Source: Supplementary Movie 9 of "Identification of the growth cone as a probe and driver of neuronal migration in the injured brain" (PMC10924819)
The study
The authors examine the tip of the leading process of migrating neurons in mice, in culture and in injured neonatal cortex, and test how extracellular proteoglycans and implanted gelatin-fibre fabric (GF) affect these cells.

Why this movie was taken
It compares fabrics with and without a heparan sulfate proteoglycan. Dcx-EGFP mouse pups had a cortical cryoinjury at P2 and a GF implant at P5; living brain slices were cut at about P7. Green is EGFP in Dcx-EGFP-positive cells (migrating neurons). Fibres were swollen in a far-red dye solution; the frames do not label where the fibre lies. Clips appear to play one after another: the first is labelled Sdc4 GF (fabric loaded with syndecan-4), the last Control GF (not loaded). A Gpc4 (glypican-4) clip may come between. Confocal z-sections were merged; the methods give one stack every 3–8 min for 8–12 h. The printed clock appears to be h:min:s and probably restarts with each clip. Scale bar 10 µm.

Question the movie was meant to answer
How do EGFP-positive cells and their processes behave near the gelatin fibres, and does this differ between loaded and control fabric?

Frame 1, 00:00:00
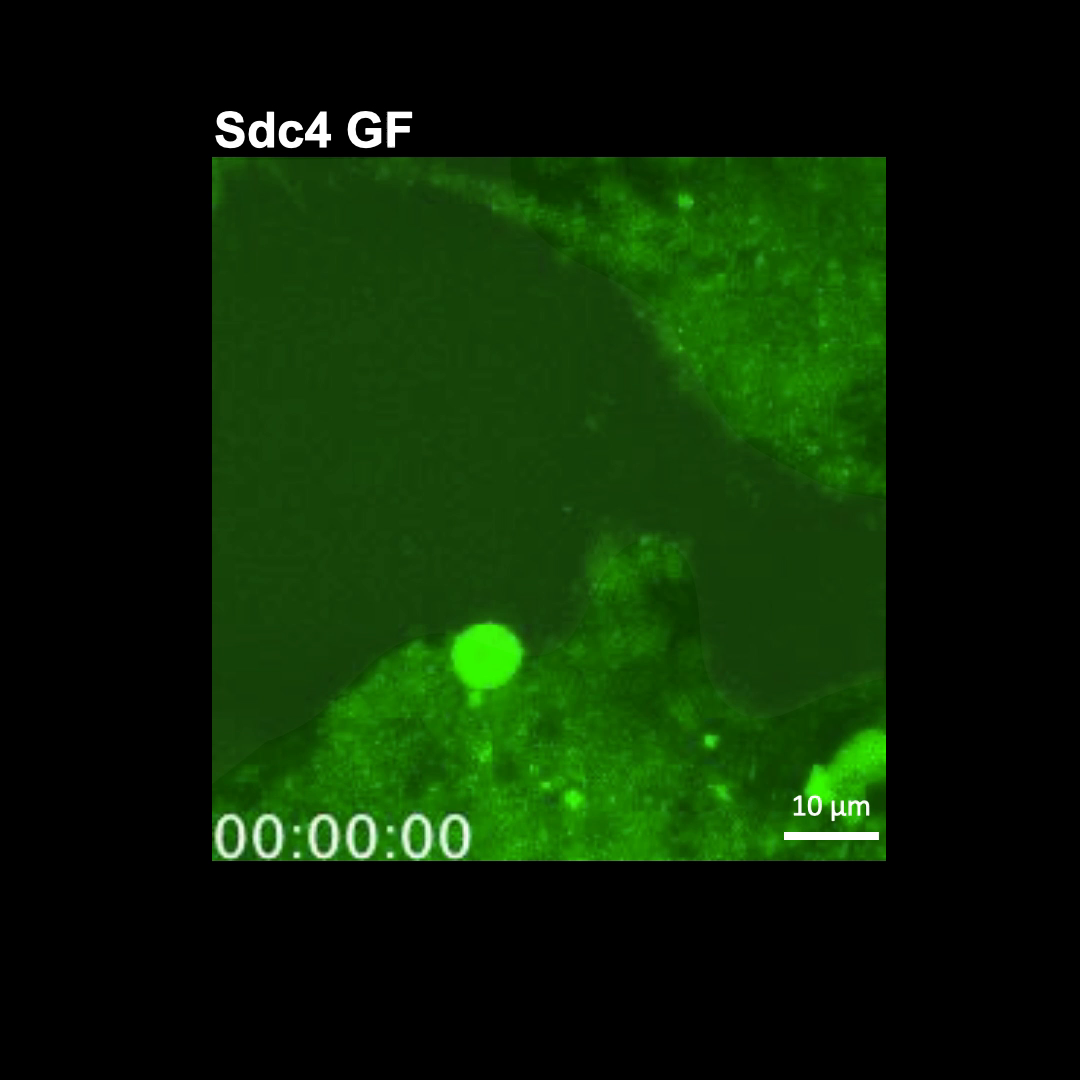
These are immature neurons in injured neonatal cortex, marked by EGFP driven by Dcx, the gene for a microtubule-associated protein of migrating neurons. In other work, such cells leave the ventricular-subventricular zone and move in steps: a leading process extends, its growth-cone-like tip tests the surroundings, then actomyosin and microtubule forces pull the nucleus and soma after it. Injured cortex is rich in chondroitin sulfate proteoglycans, which can stall axonal growth cones by activating the receptor PTPσ; heparan sulfate chains bind the same receptor but cluster it, suppress its activity and favour axon growth [PMC8197235]. Syndecan-4 on the gelatin therefore probes whether a heparan sulfate surface makes the fibre a permissive track.

At the start, one neuron sits with its rounded soma, about 7–8 µm across, at the border between tissue and a smooth, nearly signal-free region. A faint fixed shading covers that region and probably shows where the authors place the gelatin fibre, although no dye signal confirms it here. The soma has only a short stub on its tissue side and no clear leading process, so it could be resting between steps, have a process too thin to resolve, or be unhealthy. A second EGFP-positive cell, elongated, enters at the field's edge. The diffuse signal in the tissue is probably autofluorescence or out-of-focus EGFP. Neither movement nor direction can be judged yet.

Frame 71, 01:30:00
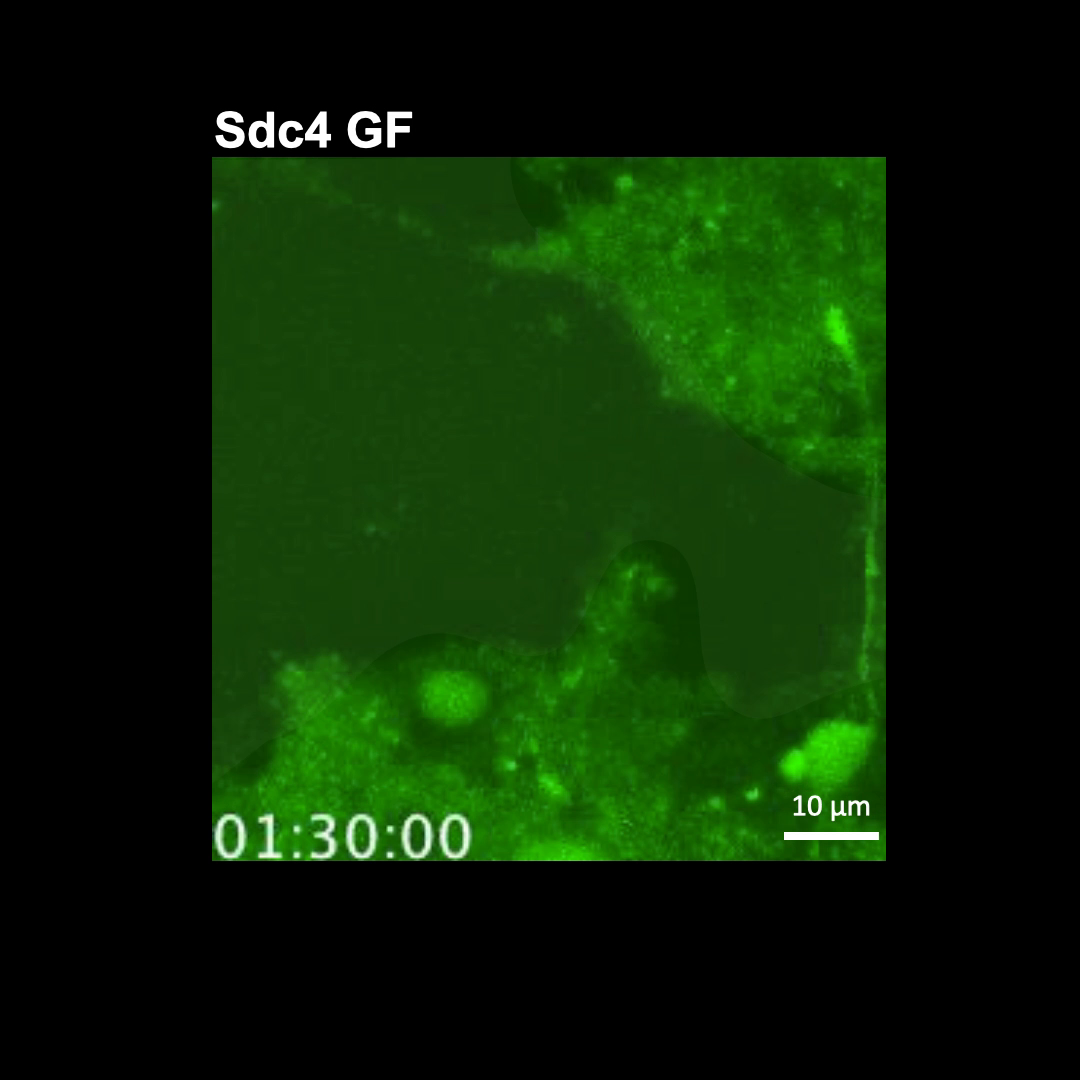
The second neuron, at the edge of the field, is now the informative one: it sends out a leading process across the presumed fibre. It shows a compact oval soma with a small side lobe and a thin process that spans the fibre region and ends about 40 µm away in the opposite tissue as a swollen, growth-cone-like tip. At 01:00 only the stretch beside the fibre is visible; the tip appears in the far tissue by 01:20 and moves about 7 µm further by 01:30, while the tissue shifts only about 1 µm, so the tip really advances. Earlier, drift of several micrometres brought more of the cell into view, so the crossing itself cannot be timed. The soma has not clearly followed, as expected if extension comes before nuclear pulling. The crossing fits a permissive syndecan-4 surface, but contact with the fibre is unproven.

The rounded neuron lost its stub and, mainly after 00:40, much of its EGFP signal, without extending a process. Its outline and size stay intact, so it is more probably slipping out of the imaged depth than losing its contents. Its small shift is largely shared with drifting tissue, so it is not evidence of migration.

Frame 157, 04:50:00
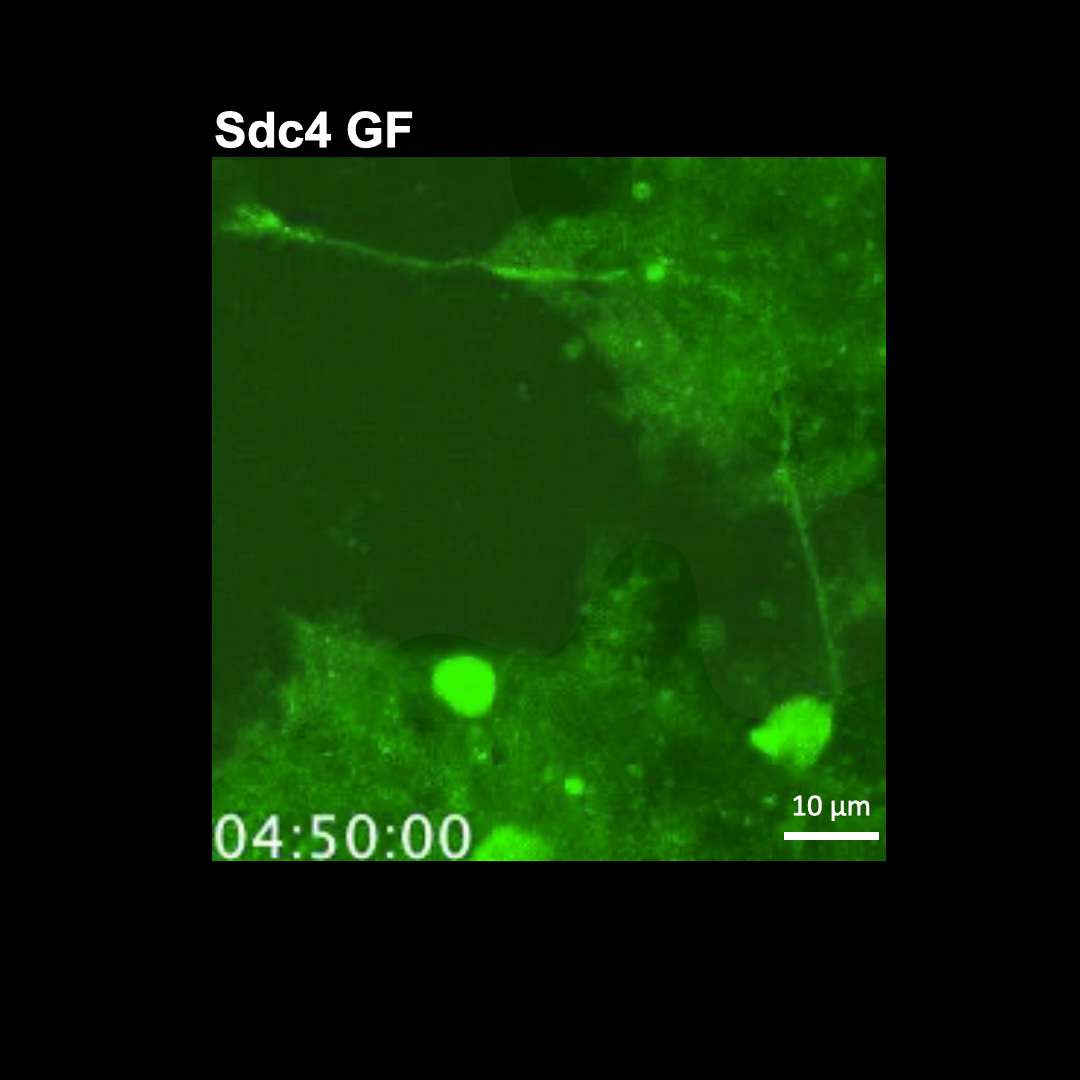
The edge neuron keeps elongating its probable leading process while its soma stays put. The tip travels through the far tissue, reaches the margin as a splayed growth cone by about 02:40–03:10, then moves out over the presumed fibre. It covers roughly 65 µm in 3 h 20 min, about 20 µm/h, and seems slower in the last half hour. The process, faint in places but probably continuous, is now near 100 µm long. Over the fibre the tip forks at 03:40, then the shaft swings and straightens, suggesting branch selection and tension from an adhering tip, probably through actin and microtubules. This fits a permissive syndecan-4 surface, but a faint strand already lay along a similar path and could be guiding it.

The soma's side lobe pinches, then merges back, without clear translocation along the process.

The rounded neuron regains its EGFP signal by 02:00, as expected if it had only left the imaged depth; it changes shape but extends no process.

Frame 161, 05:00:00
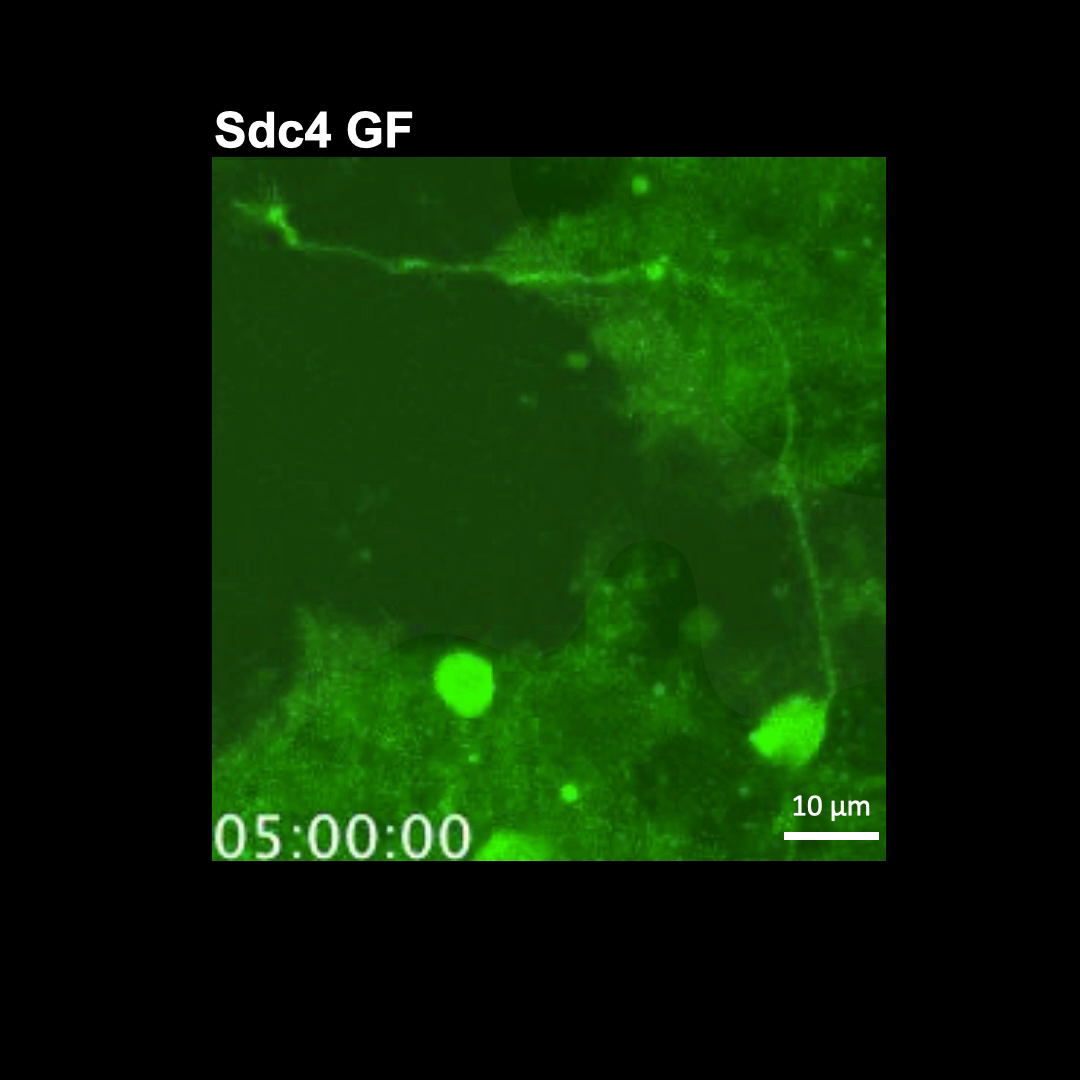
The growth cone pauses and reorganises over the presumed fibre rather than advancing. In ten minutes its splayed end narrows to a bright knot with a few thin, filopodium-like projections, and its farthest visible point sits about 1–2 µm further back, too little to call retraction. The shaft just behind it develops a sharp bend, and a small swelling appears about 15 µm back. Probably the actin-rich fringe has partly folded in while filopodia keep probing, with slack or uneven adhesion causing the bend; the swelling could be moving cytoplasm or a tilted stretch of shaft. Such pauses are common in advancing growth cones elsewhere, so this does not show that the surface is inhibitory.

The stretch through the tissue is now easier to trace back to the soma, strengthening the view that this is one process of nearly 100 µm. The soma still has not translocated, and the rounded neuron extends no process.

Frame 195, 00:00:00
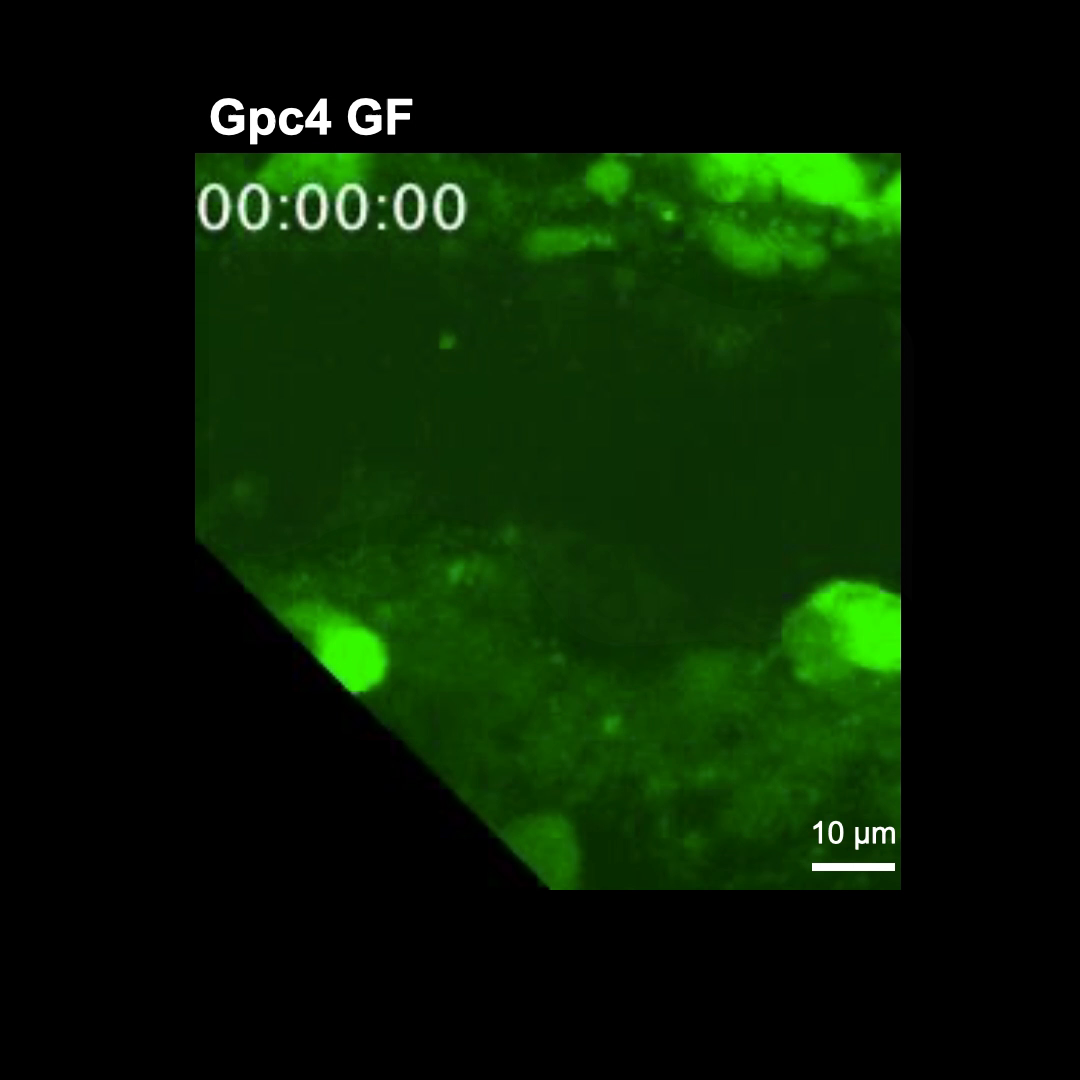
The movie now moves to different cells in a different field, beside fabric loaded with glypican-4, so nothing here continues the syndecan-4 neuron, which was last seen with its growth cone extended and its soma not translocated. Glypican-4 has a different core protein but also carries heparan sulfate chains. Similar behaviour here would suggest that the shared sugar chains matter, probably through receptors such as PTPσ, though one clip cannot prove that.

At the start, Dcx-EGFP-positive cells lie on both sides of a smooth, nearly signal-free band about 30–40 µm wide, again probably a fibre. Several crowd along one margin, a few of them elongated parallel to it. On the other side, a bright soma overlaps a dimmer body, probably a second cell, while another soma has a short, dim extension that could be a process base or an out-of-focus neighbour. No process clearly crosses the band yet, and this single time point cannot show migration or its direction.

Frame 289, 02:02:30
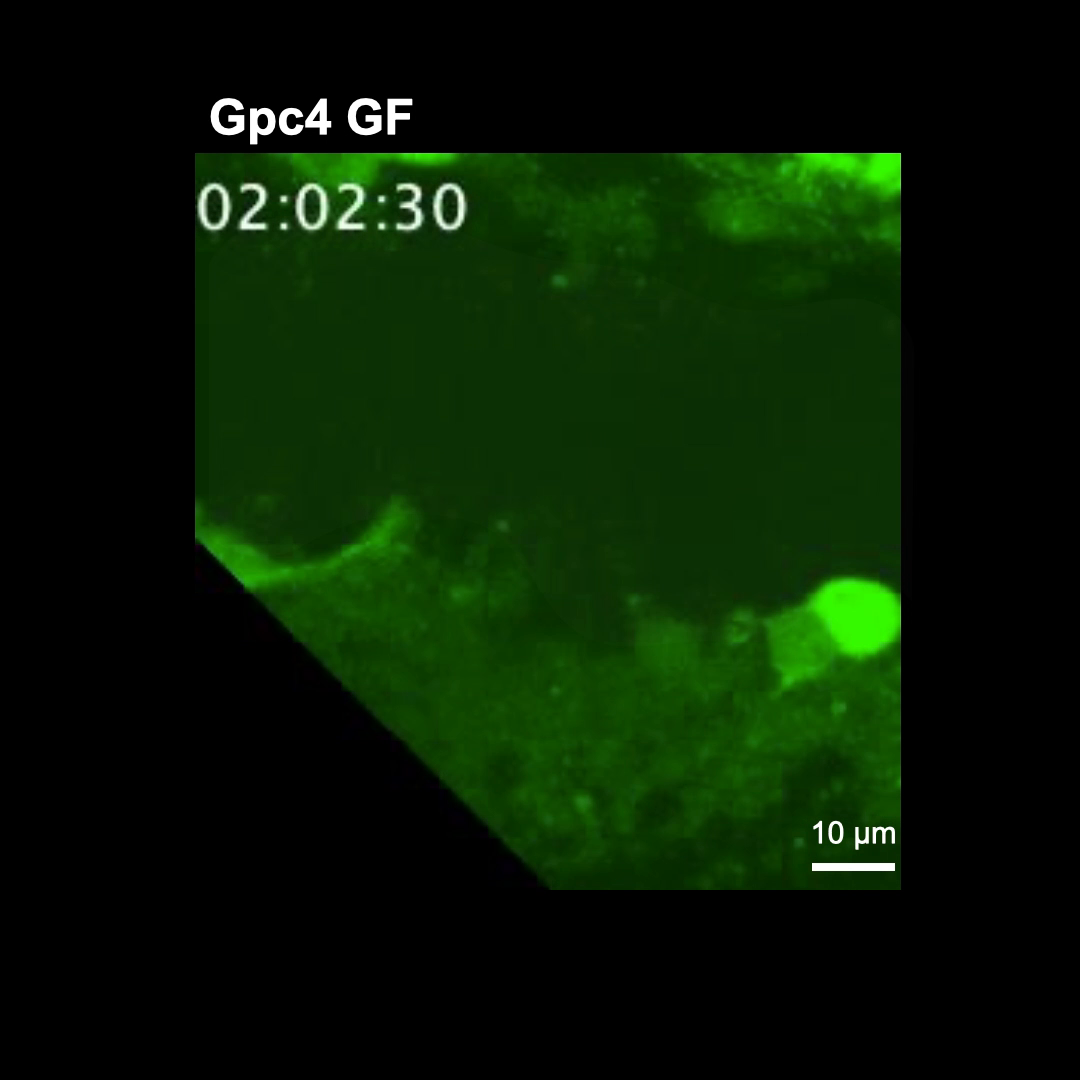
A neuron whose soma probably lies outside the field sends a process along the tissue edge of the presumed fibre. Only faint signal is there at 00:57; by 01:30 a thin process is clear, and by 02:02 it is thicker and continuous, curving toward the fibre with a broad, growth-cone-like tip at its margin. The tip gains about 9–10 µm in the last 33 min while nearby tissue barely shifts, so this is growth at a little under 20 µm/h, similar to the syndecan-4 neuron. Actin-driven protrusion with microtubules filling in behind would explain it. This fits a permissive glypican-4 surface, but contact is unproven.

The bright soma opposite probes the same margin in short cycles: its process is visible by 00:57, reaches roughly 9 µm at 01:21, shrinks to a knob by 01:30, re-extends by 01:38 and is only a faint knob again at 02:02. The soma stays put, so this is repeated sampling rather than a migration step. The dimmer body is now clearly a separate cell.

Cells along the far margin shift together with neighbouring specks, so tissue sliding could explain their movement. Another soma has left the field.

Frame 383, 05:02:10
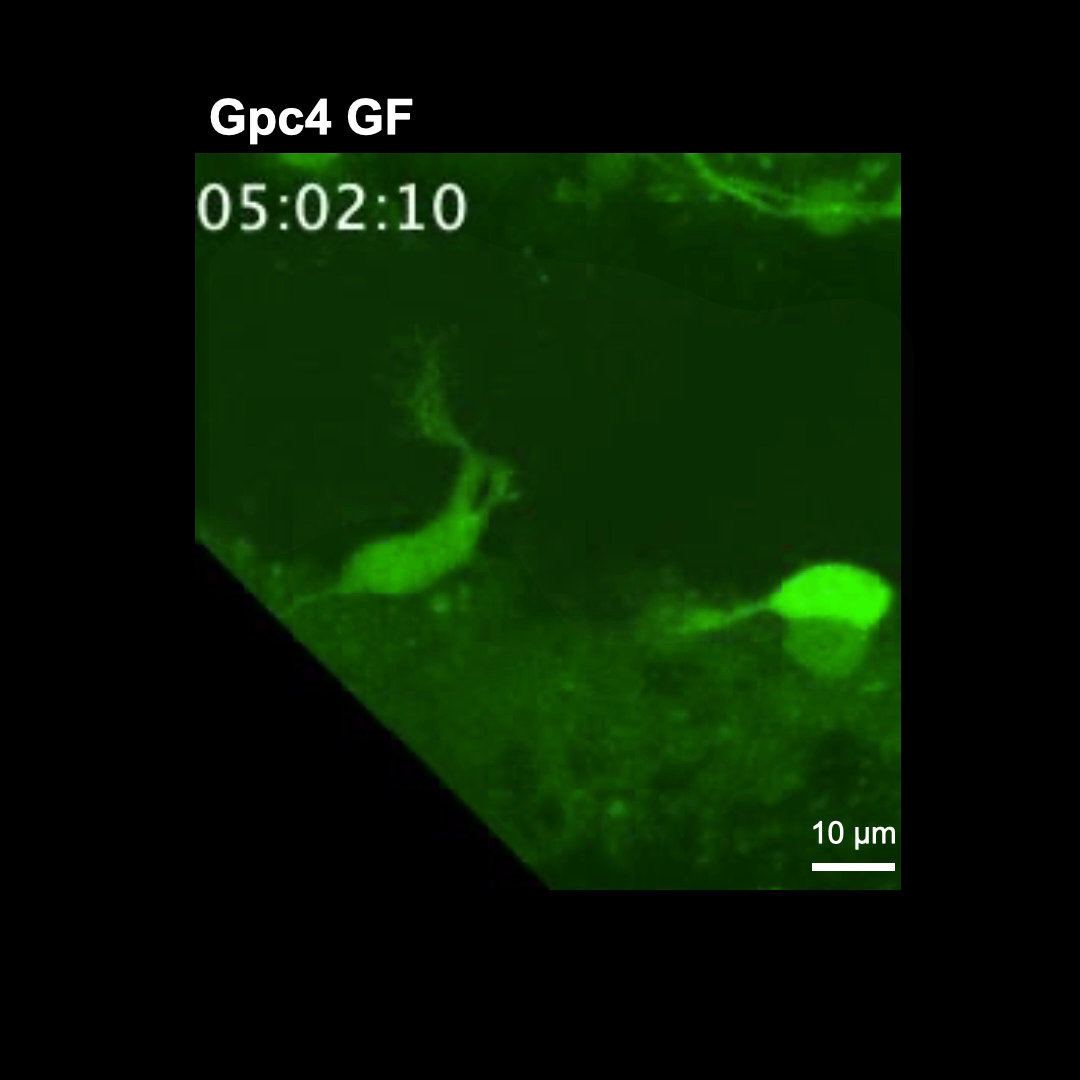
The neuron whose soma was hidden beyond the field now completes the migration step not seen in the syndecan-4 clip: its soma follows the leading process. The tip forks at the presumed fibre by about 03:00 and gains little until 04:29, while the soma enters the field. The cell's rear advances roughly 11–12 µm between 04:05 and 05:02 while specks beside it hardly move, leaving a thin trailing process. The soma elongates, then becomes compact again, consistent with actomyosin pushing behind and microtubule-motor pulling ahead of the nucleus. In the last half hour, one branch shoots about 20 µm over the fibre with a frayed tip, pointing rearward at first and then swinging outward, while the other stays short. This suggests branch selection and a turn onto the fibre, and supports a permissive glypican-4 surface, though focus could exaggerate the spurt.

The bright neuron keeps probing: its process regrows to about 20 µm by 03:48, angling into the tissue, shortens by about half by 04:13, then re-extends. Its soma stays put, so probing need not trigger translocation.

